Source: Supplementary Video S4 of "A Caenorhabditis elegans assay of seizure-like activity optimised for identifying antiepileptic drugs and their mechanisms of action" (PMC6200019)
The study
The authors develop a liquid-based assay in which mutant worms are exposed to the convulsant pentylenetetrazol (PTZ), with or without the antiepileptic drug ethosuximide, and their movements are scored by eye.

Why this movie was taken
As an example of the thrashing assay, which measures motility. Video S4 shows an unc-49 (GABA-A receptor) mutant; Video S3 shows wild type N2, so the genotype is unsure. In the assay, young adults are placed in a droplet of Dent's Ringer solution with 0.1% BSA, left 10 min to acclimatise, then thrashes (head-to-tail sinusoidal movements) are counted for 1 min. Drug treatment in this clip is not stated. One worm is seen through a stereomicroscope in transmitted light, single panel, no fluorescent marker. No clock or scale bar; many frames are duplicates.

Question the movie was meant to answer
How does a worm of this strain move in liquid?

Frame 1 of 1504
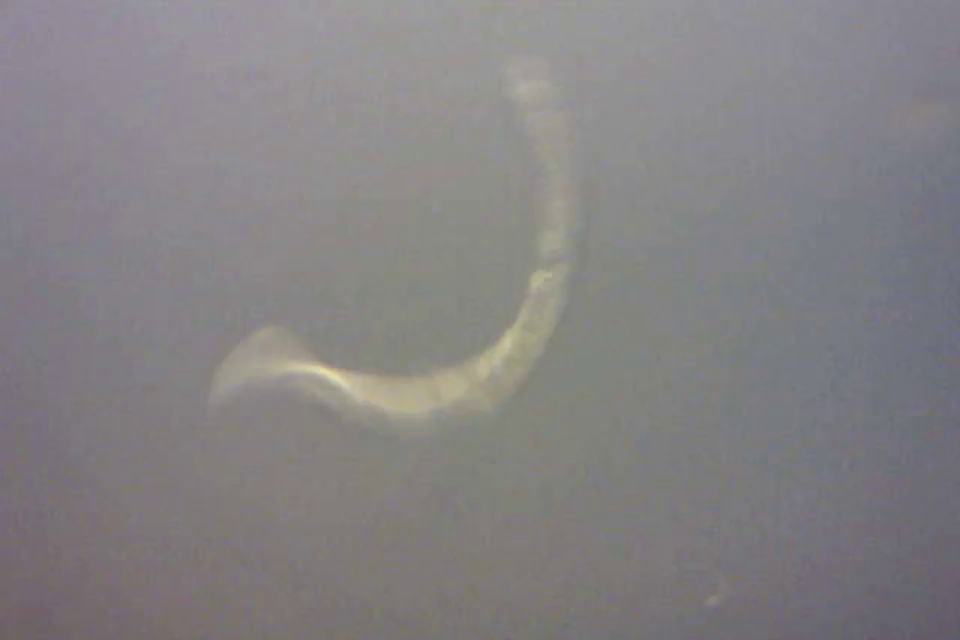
The animal is a young adult C. elegans suspended in saline, and its swimming is produced by alternating contraction of dorsal and ventral body-wall muscle. In this species, cholinergic motor neurons excite muscle on one side while driving GABAergic D-type neurons that relax the opposite side. That relaxation acts through UNC-49, the muscle GABA-A receptor, a chloride channel. With little load from the fluid, wild-type worms make wide, rapid C-shaped bends, typically one to two cycles per second. If UNC-49 is missing, both sides can contract together, so bends should become shallower or slower, and the body may shorten. The thrashing assay tests how well this alternation works, although the strain and any drug treatment here are uncertain.

The worm is already actively bending. One broad curve occupies most of its length, so muscle on the inner side is probably shortened while the outer side is stretched. Near one end the curvature reverses, and that end smears into a fan, showing that it swept sideways during the exposure while the midbody stayed nearly still. Mottled contrast along the trunk probably comes from the granular intestine and gonad. I cannot yet tell head from tail, and one posture cannot reveal rhythm or genotype.

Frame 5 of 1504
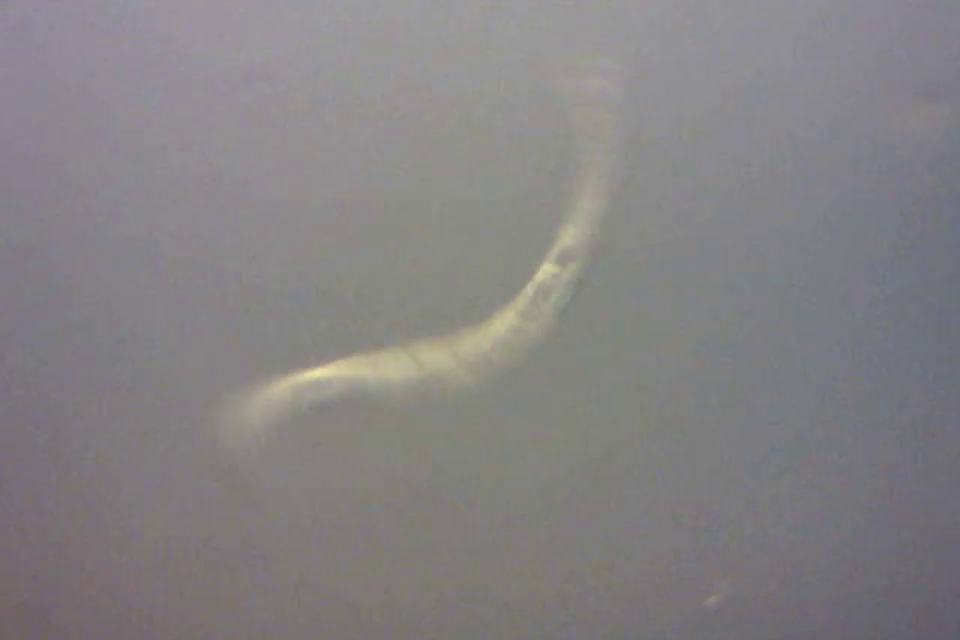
The worm is unwinding its first bend while a bend of opposite sign takes over part of the body, so the muscle is already alternating between sides. The deep curve of the midbody has opened and both arms have swung outward, leaving a shallow S. The reversed curvature, at first confined to the end that had fanned out, now reaches farther toward the midbody.

Muscle inside the old bend is probably relaxing as the opposite side shortens, with elastic recoil of the cuticle and internal pressure helping to straighten the trunk. Forward-swimming worms send bends from head to tail, so the end where the reversal began is tentatively the head, though a backward-travelling animal would reverse that reading.

The trunk clearly is not locked in contraction on both sides. That does not prove intact UNC-49 signalling, because GABA-deficient worms can still generate bends; repeated cycles are needed to judge rate and depth.

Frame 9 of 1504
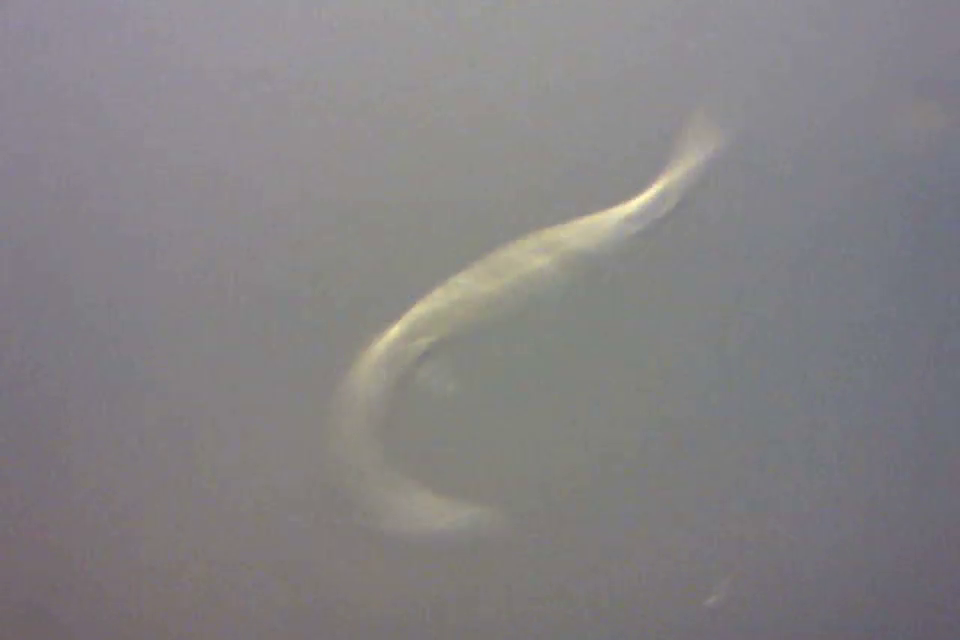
The worm is passing the reversed bend along its trunk. Curvature that had occupied mainly the tentative head end has deepened into a broad hook that includes much of the midbody, while the old bend survives only as a shallow curve toward the opposite end. This order, with the leading end sweeping round first and the trunk following, strengthens the reading of a head-to-tail wave and forward swimming. The finer taper of the trailing end weakly agrees that it is the tail.

Cholinergic motor neurons are probably recruiting muscle along the new inner side in sequence, with stretch feedback from each bent region helping to trigger the next, as shown in other C. elegans work. The depth of the hook means that the outer-side muscle yields enough to be lengthened here. This argues against severe co-contraction in the anterior half, but it does not show that UNC-49 is intact, because strong excitation and body elasticity could also produce it.

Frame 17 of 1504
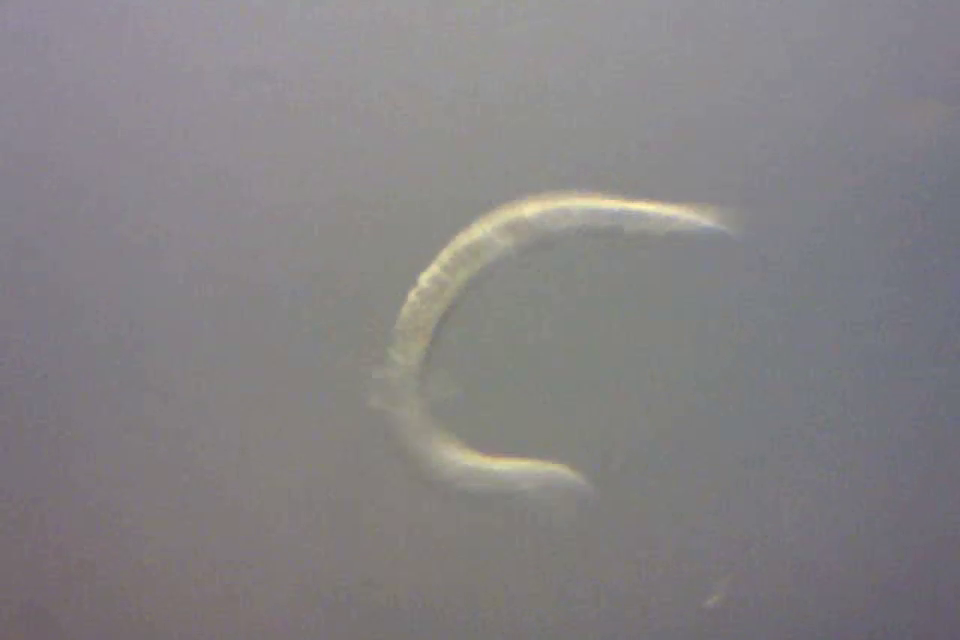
The worm completes this bend along nearly its whole body while the leading end starts the next one, so the swimming wave has reached the tail. The shallow opposite curve that remained in the tail first straightened and then joined the main bend, leaving a wide C. Meanwhile the blunter end, which had led the hook, has begun to tip back toward the outer side. Its blunt shape beside the other end's fine point strengthens the head assignment and forward swimming.

Posterior muscle on the inner side was probably recruited last, just as head motor neurons switched sides. The trunk is sharper now, suggesting that it has slowed near the turning point of the stroke.

Muscle on the outer side has now lengthened along most of the body, including the posterior, which extends the earlier argument against severe co-contraction. A deep C fits wild-type swimming, but a single stroke cannot exclude an unc-49 mutant with slower or less regular cycles.

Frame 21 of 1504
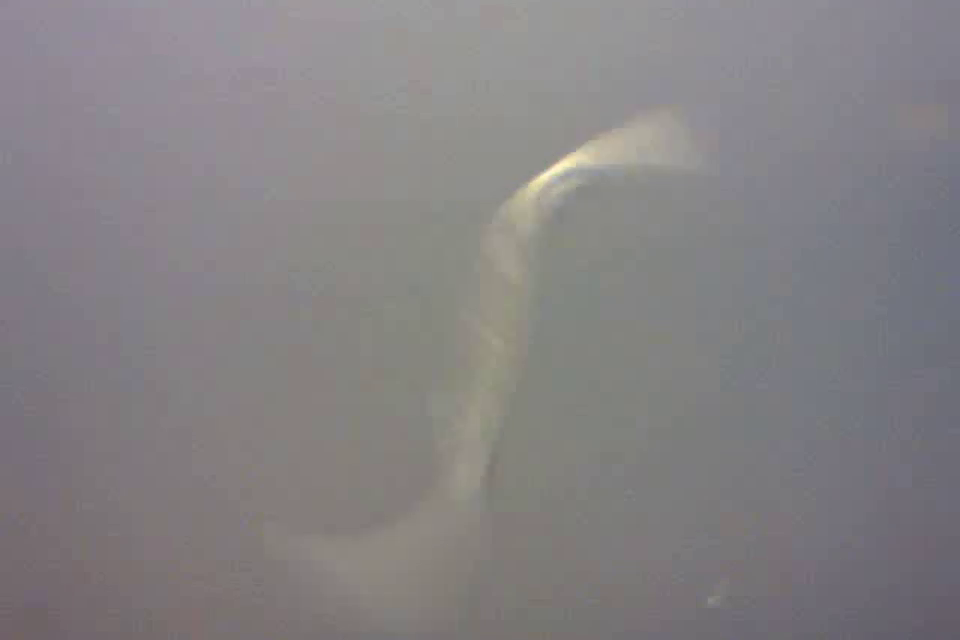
The worm is throwing its head into the next stroke, reversing the bend from the front while the tail still holds the old one. The head first swung out of the C, then swept far to the other side, smearing into a broad fan. The trunk behind it has straightened, and the old curvature survives mainly in the posterior, where the tail is also moving quickly. The trunk is therefore at the crossover between bends, when outer-side muscle is probably taking over as the former inner side relaxes.

This second reversal mirrors the first, again starting at the blunter end, which further supports forward swimming. The head held this side for about 16 to 18 frames, and the trunk for about 15, with the deep C nearly stationary for several frames in the middle. One half-stroke does not give the cycle: the return may be shorter or longer, and a lingering bend need not mean slow relaxation. No tempo, and therefore no hint of genotype, can be taken from it until both sides have been seen.

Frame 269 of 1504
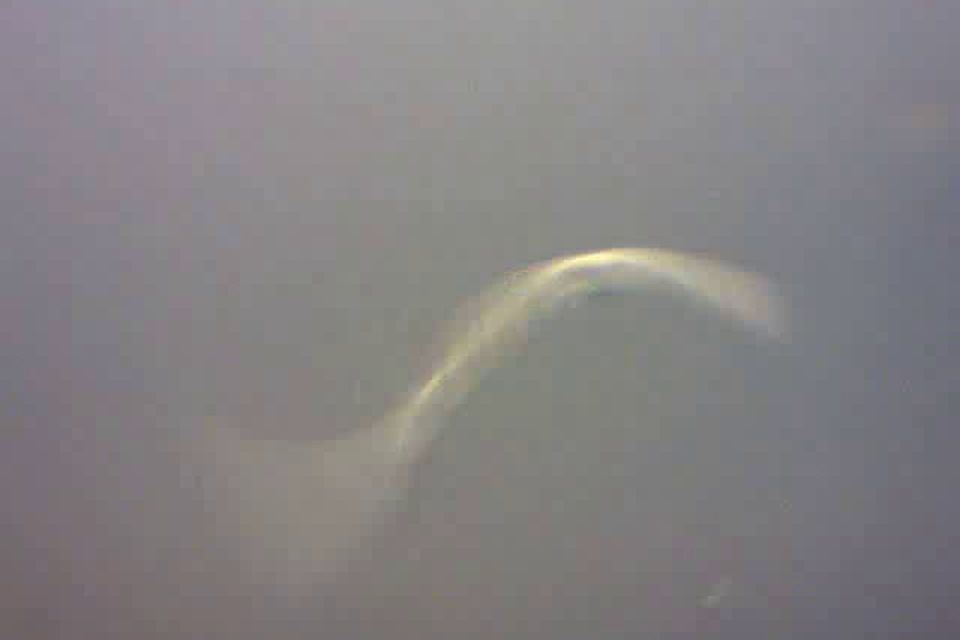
The worm has settled into a regular thrashing rhythm, so its motor circuit is alternating the two sides without any sign of shortening or locking. Over the latest cycle the trunk passed from a U bend, through nearly straight, to a deep C on the opposite side. The head reversed first each time and the tail flipped last. The head has now begun the next reversal, and the posture nearly repeats frame 21 with the body axis turned by about 20 degrees. The head-to-tail order has therefore held.

Alternating muscle drive is probably intact enough for each side to yield in turn, and no fatigue or convulsive stiffening is visible.

Thirteen successive cycles took 17 to 21 frames each, averaging 19, with about 9 frames on either side. The opening C, which the trunk held for about 15 frames, was therefore an unusually long stroke, and the animal quickened straight after it. At a presumed 30 frames per second this is about 1.6 cycles per second, or 1.3 at 25, within the wild-type range. The depth and regularity favour wild-type-like swimming but cannot settle the genotype.

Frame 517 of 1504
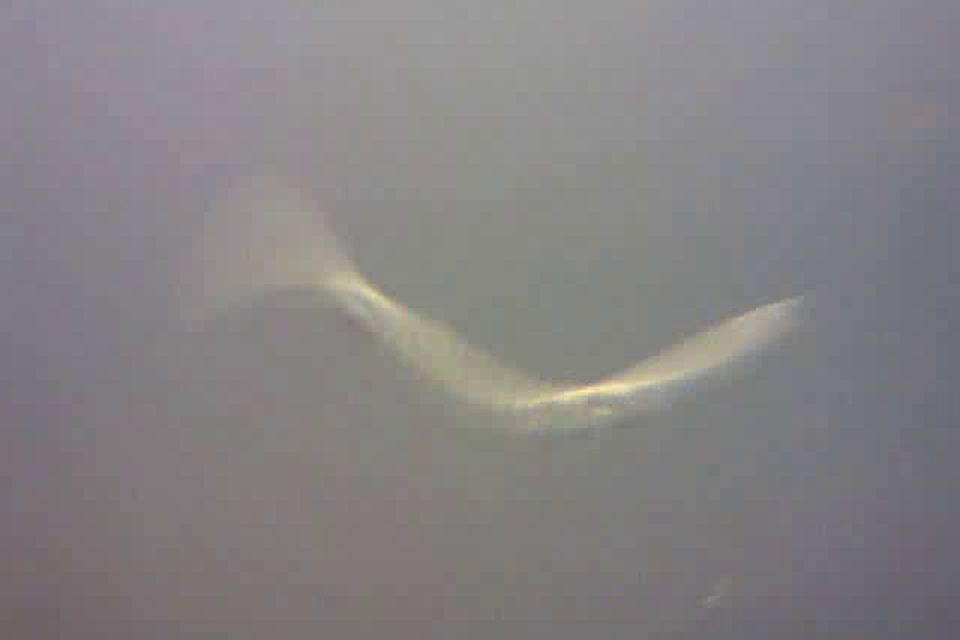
The worm broke off its thrashing once in this interval to curl into a tight, omega-like coil, then went back to regular strokes. At about frame 331 the head bent to one side as in an ordinary stroke but kept going, curling round until its tip reached the trunk by about frame 355. The tail bent slightly the other way and showed a fine whip-like point, so the coiling, leading end is the head.

The trunk stayed bent to that side for about 54 frames instead of the usual 9. The head then peeled away, swung wide to the other side, and led the new bend back along the body; alternation was restored by about frame 390. Because the bend kept deepening smoothly and opened from the head, this looks more like a turn than a rigid spasm. In other work such turns start with a sharp head bend, helped when tyramine quiets the GABAergic RME head neurons (PMC6062986). Nothing here reports those neurons, and the body axis turned by only about 10 degrees.

Afterwards the cycle was about 17 frames, slightly shorter than the 19 before, with shallower trunk bends. The coil did not exhaust the animal, and it does not establish whether UNC-49 is present.

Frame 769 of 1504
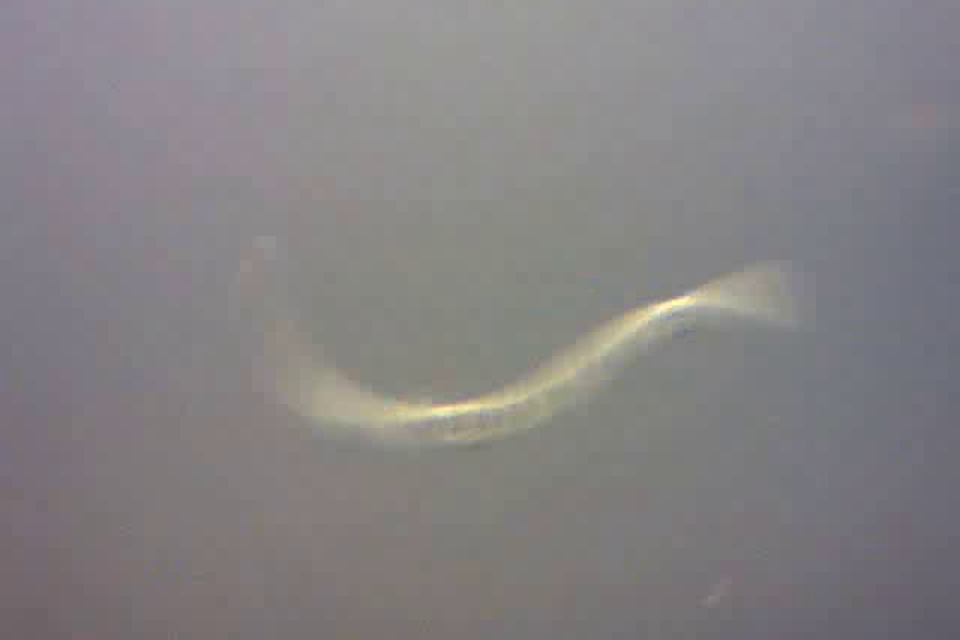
The worm is thrashing at much the same pace, so its motor circuit is still alternating the two sides with no visible decline and no further coil. Its latest cycle took about 19 frames, and cycles through this interval averaged 18, with similar time spent on each side. Each reversal begins at the head while the tail still holds the old bend, as it does now, so excitation is probably still recruiting muscle from front to back.

The anterior and midbody again reach a deep arch on one side and a broad U on the other. The shallower bends after the coil were therefore not the start of fatigue; body roll or ordinary variation is more likely.

The waves run in the forward direction, but the worm has hardly travelled since frame 517. Wide bends in a droplet may produce little net thrust, or a nearby surface may hold it. Steady, deep alternation remains wild-type-like, but an unc-49 mutant cannot be excluded.

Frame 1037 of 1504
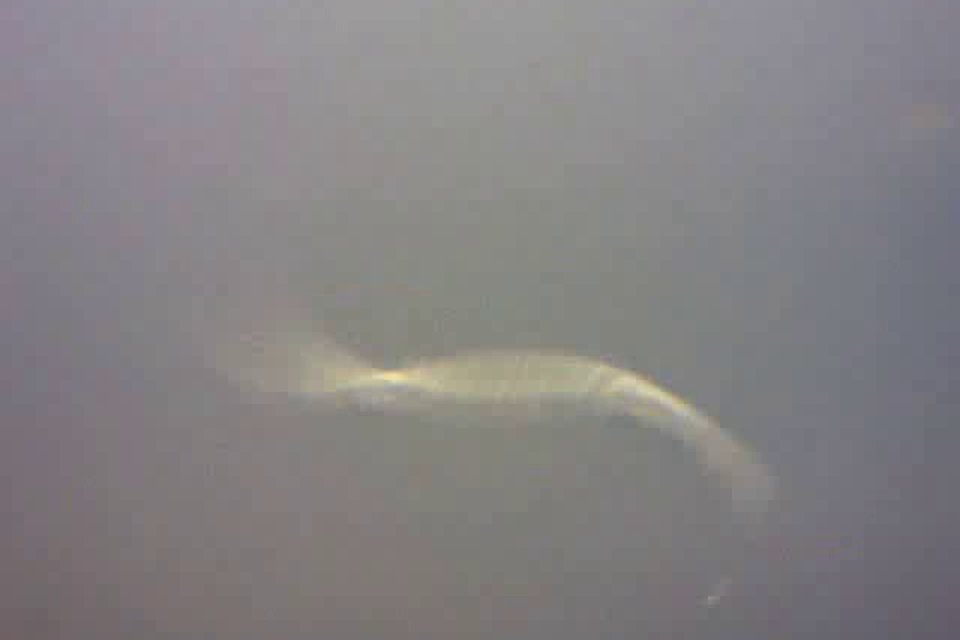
The worm's motor circuit is still alternating the two sides, but the rhythm has slowed slightly. Cycles in this interval averaged just under 21 frames, against 18 before, with no change in the depth of the bends and no pause. The extra time seems to lie mainly on one side: the trunk spent about 12 frames arched that way and 9 frames in the opposite bend, although the limited timing makes the split approximate. This could be a small bias in drive or in how quickly one side yields, and need not mean fatigue.

The head again reverses first, and the tail still holds the previous bend as the trunk crosses through straight. The worm remains almost in place while its body axis slowly turns, so the unequal strokes may be steering it.

In other work, worms lacking GABA signalling swim at a lower frequency with smaller, less symmetric bends (PMC7986531). Deep bends sustained at this tempo are therefore a hint of working inhibition, probably speeding relaxation of the opposing muscle. The mild asymmetry is a weak hint the other way, and the uncertain frame rate leaves an unc-49 mutant possible.

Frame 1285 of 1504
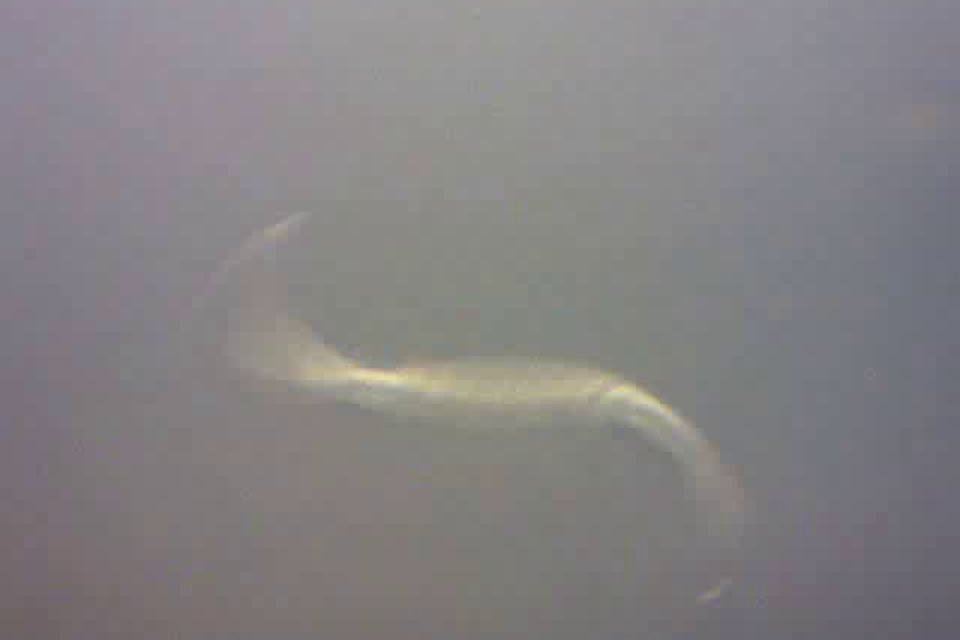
The worm's motor circuit is still driving alternating bends, now at about 19 frames per cycle, so the slight slowing of the previous interval has not continued. Muscle on each side still shortens fully while the other yields: in the latest cycle the body passed from a deep U to a deep arch, and the trunk is crossing back through straight now. Here the arch lasted longer than the U, as it has on average through this interval by a frame or two, so the two sides are close to even but perhaps not identical. No rigid spell or shortening is visible.

Transverse bands in the rear half are clearest at the deepest arch, while fainter lines also cross the body in the opposite bend. They may be cuticle folding, or internal structures such as eggs or gut; bending probably makes them easier to see.

Bends still start at the head and reach the tail last. The leading end narrows to a point at the end of some strokes, but the earlier coil showed the other end to be the whip-like tail, so the waves still run in the forward direction. The steady rhythm remains wild-type-like without settling genotype.

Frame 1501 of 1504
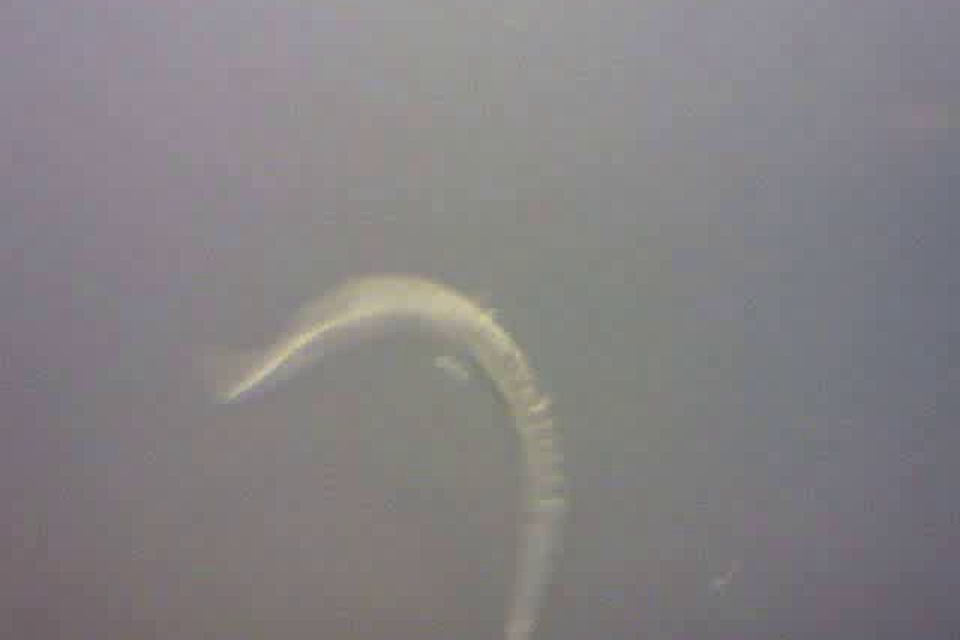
The worm's rhythm broke down twice in this last interval, each time into a tight coil, before alternating bends returned. The first coil began with the next U bend: the head kept curling inward and the trunk stayed bent that way for about 42 frames instead of 9. The head then peeled out and led new strokes, but these were uneven, with much deeper bends toward the coiling side and cycles of 21 to 26 frames. At about frame 1405 the worm coiled again toward the same side, bringing its head close to its tail. The head swung out at about frame 1430, yet the trunk did not bend the other way until about frame 1474.

The coils close smoothly and open from the head, and the body axis turned by about 40 degrees over the interval, which suggests turning behaviour. A failure of one side to relax promptly, as weak inhibition might cause, would be an alternative. The tail has now left the field, so the end of the wave cannot be checked.

Transverse bands persist through bends to both sides, favouring internal structure or lasting cuticle folds. The oblong fleck beside the midbody has accompanied the worm since early in the clip, so it is probably attached debris rather than a freshly laid egg. Genotype and drug treatment remain unresolved.

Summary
The worm swims by shortening body-wall muscle on one side while the opposite side yields, then swapping. In this species cholinergic neurons drive the contraction, and GABA acting through UNC-49 helps relax the other side. Each bend starts at the head, spreads through the trunk and reaches the tail last, the order expected for forward swimming, although the animal travels little. Its first stroke is held unusually long, about 15 frames. From then on a steady cycle takes 17 to 21 frames in most of the clip, averaging 19, with a slight slowing to about 21 between frames 770 and 1037. If playback is 25 to 30 frames per second, this is about 1.3 to 1.6 cycles per second.

Three times the worm leaves this rhythm and curls its head round into a tight, omega-like coil, always toward the same side. The trunk stays bent that way at about frames 328–382, 1286–1328 and 1405–1474, roughly 42 to 69 frames instead of the usual 9. Each coil opens from the head, and alternating bends return. Strokes after the second coil are lopsided, and the body axis turns noticeably over the last 200 frames.

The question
The movie answers partly. This worm moves in liquid by regular, wide, alternating C-shaped bends with little net travel, interrupted by three coils. The steady rate corresponds to about 80–95 cycles per minute at 25 to 30 frames per second. No shortening with both sides contracted was seen. In other work, unc-49 mutants thrash less than wild type (PMC11296113), and worms lacking GABA signalling swim with lower frequency, smaller bends and less even alternation (PMC7986531). The fast, deep and mostly even strokes here are therefore more like wild type.

Another swimming clip from the same study, the next in file order (mmc5), shows a worm whose bends come irregularly, often 22 to 44 frames apart, and favour one side. If the two were filmed at similar frame rates, that animal is slower. This would fit the alternative numbering, with the present clip as wild type and the other as unc-49, but neither is labelled. Strain, drug treatment and frame rate are not established, and one animal per clip cannot measure the effect of unc-49 loss.

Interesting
1. The coils all go to the same side, close smoothly and open from the head, so they are probably turns; omega turns in other work are usually ventral (PMC6062986). Slow relaxation of one side is an alternative. I am confident of the coils, not of their cause or of which side is ventral. Midline tracking at higher resolution in N2 and unc-49 worms, with the vulva marking the ventral side, would test this.

2. An oblong fleck stays close beside the midbody from about frame 7 to the end, moving with the worm. It is probably debris attached to the surface; a recently laid egg is unlikely because it was there from the start. Sharper imaging of the vulva, or recovery of the object, would decide.

3. Transverse banding marks the trunk early and late in the clip, through bends to both sides. It may be eggs, gut or folded cuticle; persistence favours internal structure, weakly. High-magnification imaging of restrained and swimming worms, including egg-free young adults, could separate these.

